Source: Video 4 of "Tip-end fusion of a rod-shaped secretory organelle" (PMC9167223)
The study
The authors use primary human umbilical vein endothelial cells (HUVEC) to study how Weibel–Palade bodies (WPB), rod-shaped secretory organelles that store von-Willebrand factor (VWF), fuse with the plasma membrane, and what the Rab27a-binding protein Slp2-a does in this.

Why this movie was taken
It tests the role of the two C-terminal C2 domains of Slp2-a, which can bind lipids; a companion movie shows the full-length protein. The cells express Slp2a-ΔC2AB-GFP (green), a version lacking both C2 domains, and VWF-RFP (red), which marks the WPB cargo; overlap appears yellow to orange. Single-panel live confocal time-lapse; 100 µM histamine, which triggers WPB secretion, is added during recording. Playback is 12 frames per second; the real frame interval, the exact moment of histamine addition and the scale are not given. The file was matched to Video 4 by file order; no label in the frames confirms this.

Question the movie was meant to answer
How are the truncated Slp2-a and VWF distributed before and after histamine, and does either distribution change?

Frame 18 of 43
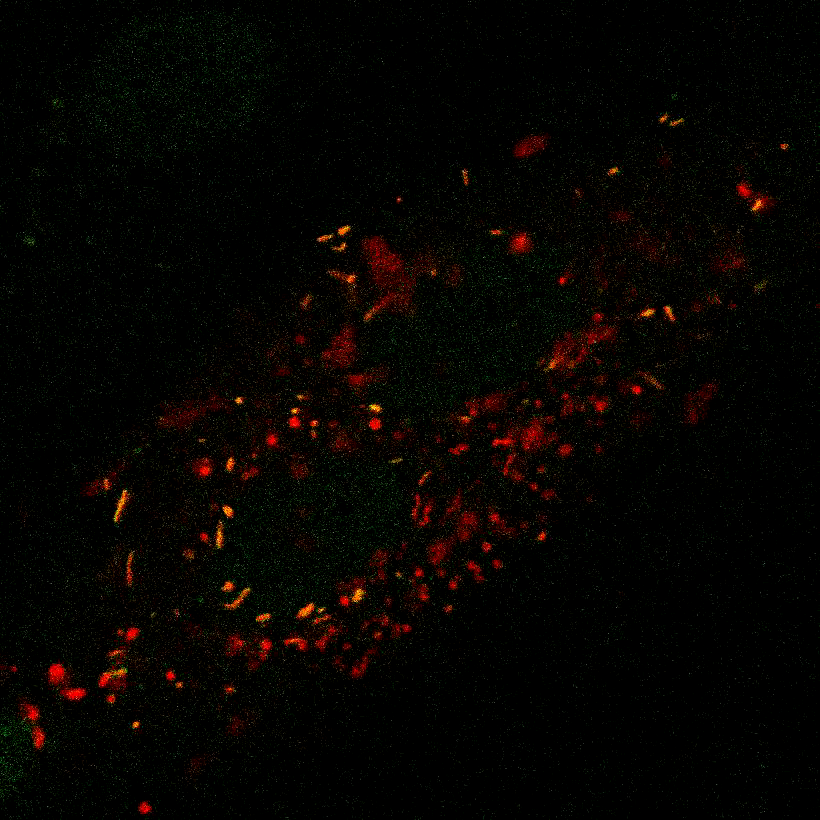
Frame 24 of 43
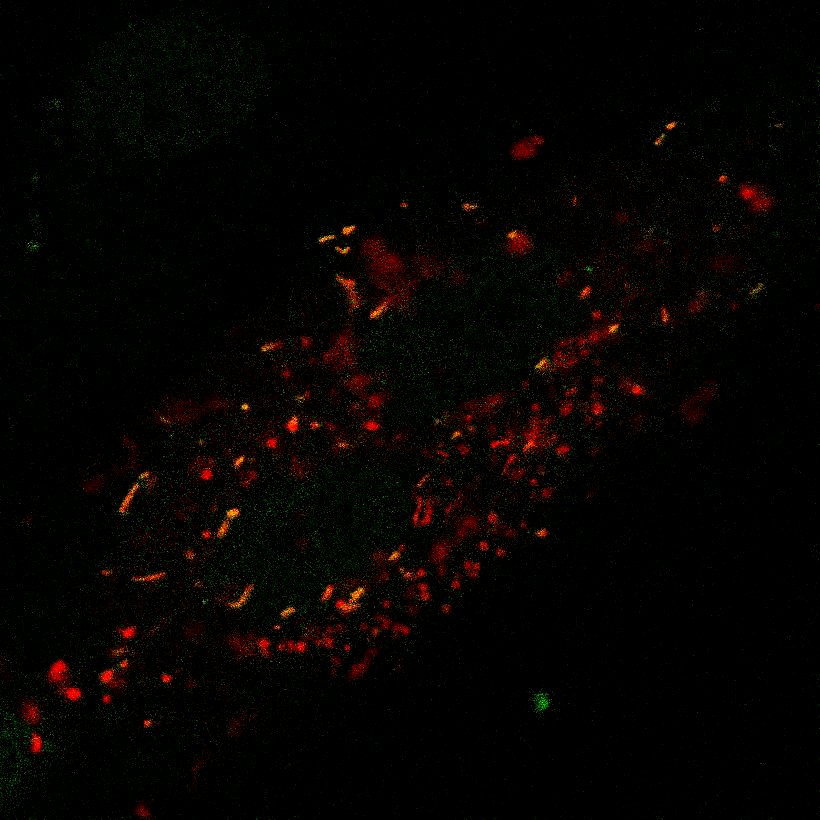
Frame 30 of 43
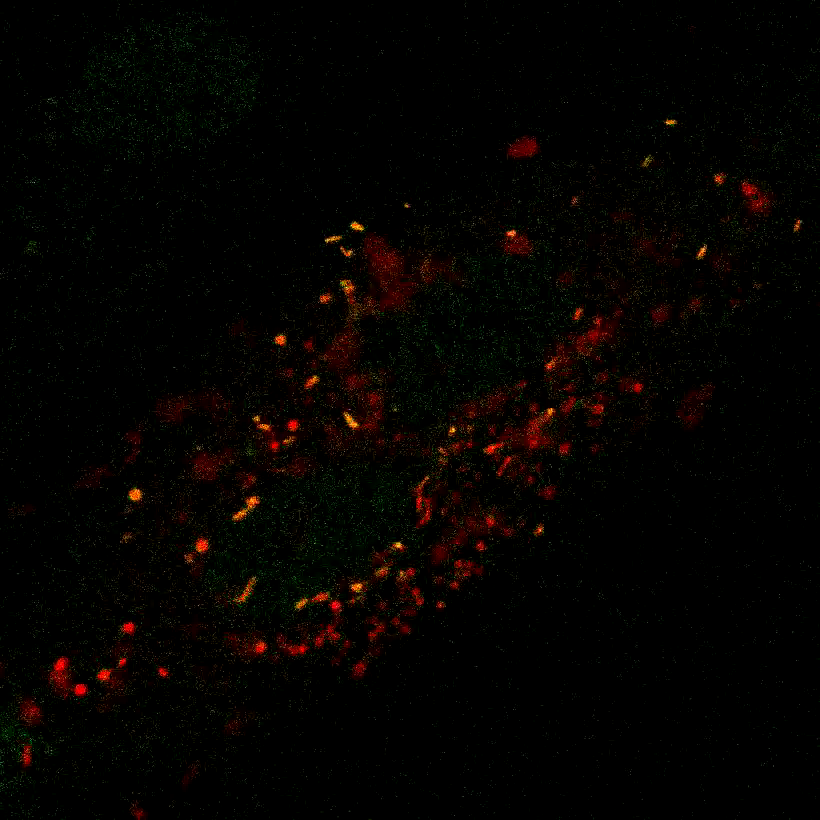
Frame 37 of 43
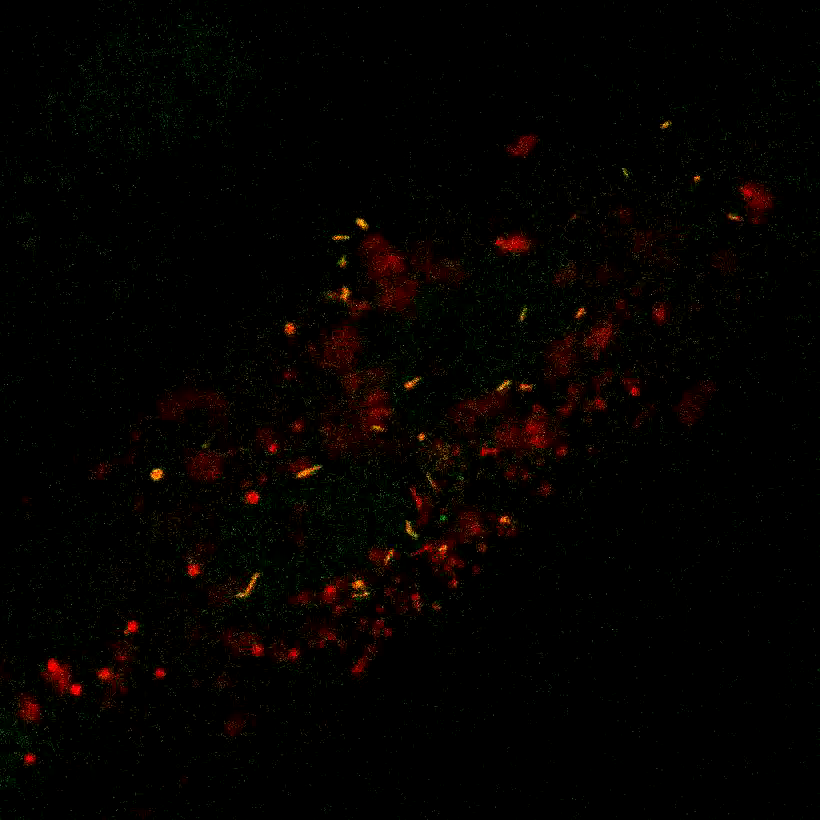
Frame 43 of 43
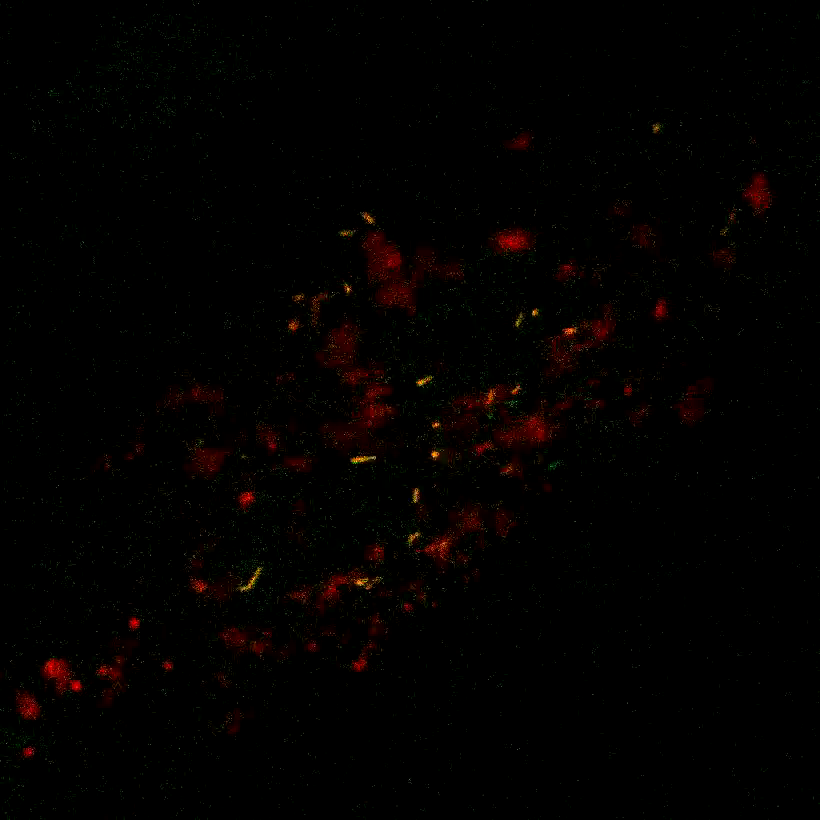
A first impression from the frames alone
A collapsed sphere that keeps Slp2a-ΔC2AB travels several diameters to an old release patch and vanishes there. Seen: a flank rod at frame 26 is a compact double-labelled sphere at 28. It barely moves until about 31–33, then advances at each sampled step toward a long-standing VWF patch near the lower nucleus. It is dim there at 40 and gone at 43. Nearby patches hardly move, so stage drift does not explain it. Established: transiently fused WPBs can round up, and full merger with the plasma membrane ends organelle transport. Inference: this may be a rounded granule that resealed, or that swelled without fusing, keeps Rab27a machinery and is transported again. Reaching an existing patch could mean a second fusion at a used site, or chance followed by loss of focus.

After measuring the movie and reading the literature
A rounded granule keeps its coat and travels
In one human endothelial cell after histamine, one rod-shaped storage granule rounded into a ball that kept its cargo and outer marker, moved roughly 5 micrometres and faded beside an old release patch; whether it had opened, resealed or simply left focus was not tested.

Weibel-Palade bodies are rods because their VWF cargo is packed in tubules. When the lumen loses its acidity, usually because a fusion pore opens, they become balls. Could one such ball here have stayed a closed, transportable organelle? The deciding tests (dye entry, lumen pH, z-stacks, motor block) cannot be run on this movie, so the cause stays open.

What is seen is one event in one cell. A flank rod at frame 26 is a ball at frame 28, about twice as wide as the rod. It keeps VWF-RFP and Slp2a-ΔC2AB-GFP through frame 37, although red is saturated. It is still until about frame 31, then moves 55 px by frame 40 in one general direction, while frame shifts stay below 1 px and the patch stays put. By a scale matched by eye to Fig. 3B that is about 4.7 um for a ball about 1 um wide.

The ending is weaker than first described. The ball dims while still short of the patch, leaving a trace at its edge at frame 42. The patch gains no red. Loss of focus is the simplest reading, but green falls somewhat faster than red, so a late opening remains possible.

Balls that keep GFP also form with wild-type Slp2a (Videos 3 and 5) and the DN mutant (Video 6), so this does not need loss of the C2 domains. Long travel occurred in 1 of the 5 GFP-keeping balls followed. In Video 3 the ball sat in place, abruptly lost GFP and left a red patch, as expected on opening.

Several results count against a strong reading. The Video 5 ball kept both labels throughout, and the authors call it fused, so keeping GFP is not proof of closure. Another GFP-keeping ball here hardly travelled, and a GFP-negative one may have moved about 41 px.

Most of this has precedent. Transiently fused granules become spheres that keep VWF and Rab27A and persist inside cells; resealing is discussed; histamine-driven dynein transport is published. Keeping a Rab27a-binding marker is therefore expected. What I did not find in the passages read is a rounded sphere followed over several micrometres.

I give a closed or resealed, moving granule about 0.5. Targeting of the old patch is unsupported. The practical caution, from one event, is that collapse to a ball need not equal completed secretion.

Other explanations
1. Still joined to the plasma membrane by a narrow pore and carried with the membrane or cortex. For: Video 5's GFP-keeping sphere is called fused by the authors, and red sphere B may drift about 41 px, in another direction. Against: patch and sphere A barely move. About 0.3.

2. A full or second fusion at the patch, as the cause of the disappearance. For: G/R falls during the fade. Against: no red gain in the patch, gradual dimming that starts before contact. About 0.25. Fast wash-off of VWF is not excluded.

3. A rod tilted end-on. Against: about twice the rod's width, and round for at least seven distinct frames. Under 0.05.

4. Two organelles swapping between sampled frames. Against: centroids agree within 5 px at frames 26-28 and label ratio is similar. About 0.1, because the frame interval is unknown.

5. Stage drift, splice or compression. Against: registration. Under 0.02 for the travel; compression does affect frames 42-43.

6. An effect of the missing C2 domains. For: long travel seen only with this construct. Against: 1 of 2 spheres here, and GFP-keeping spheres also form with wild type and the DN mutant. Not testable.

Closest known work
Nearest: PMC4169479 (passages opened). Same: HUVEC WPBs collapse to spheroids after transient fusion and keep VWF/pro-VWF and Rab27A; mean radius 0.49 um (here about 0.5 um); dye-containing spheres persist inside the cell for minutes, and later WPBs can fuse with them. Differs: fusion is proven there with dye, Slp2-a is not the marker, and no travelling sphere appears in the passages read. Left as new: one rounded, Slp2a-marked sphere followed over about 5 um.

PMC5558267 (passages opened): en bloc retrieval of fused structures and resealing lingering-kiss events; no Slp2-a or travel in the passages read.

PMC6605797 (passages opened): histamine-driven, dynein-dependent movement of some WPBs to the MTOC; the passages read do not concern rounded post-fusion spheres.

PMC4760305: abstract only; MyRIP restricts WPB movement.

Babich 2008: only as cited in a check, not opened.

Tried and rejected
Stage drift: rejected. End-on rod: rejected by width. Cargo delivery into the patch: patch red 50-52k at frames 35-38, 48.8k at 40, 43.7k at 42, so no gain; weak against wash-off and the dimmer late frames. Hollow GFP ring at frames 28-37: only a slight, uneven central dip (105, 96, 116), not claimed. 'GFP-keeping spheres move and GFP-negative ones do not': rejected, because sphere D (G/R about 0.35, at the cut-off) made one 14 px jump and stopped, and B may have moved 41 px. 'GFP kept means closed': not accepted, because of Video 5. The census found few GFP-positive round objects, and its early hits were small and may be short rods. A third yellow sphere at frame 28, near (236,503), could not be followed.

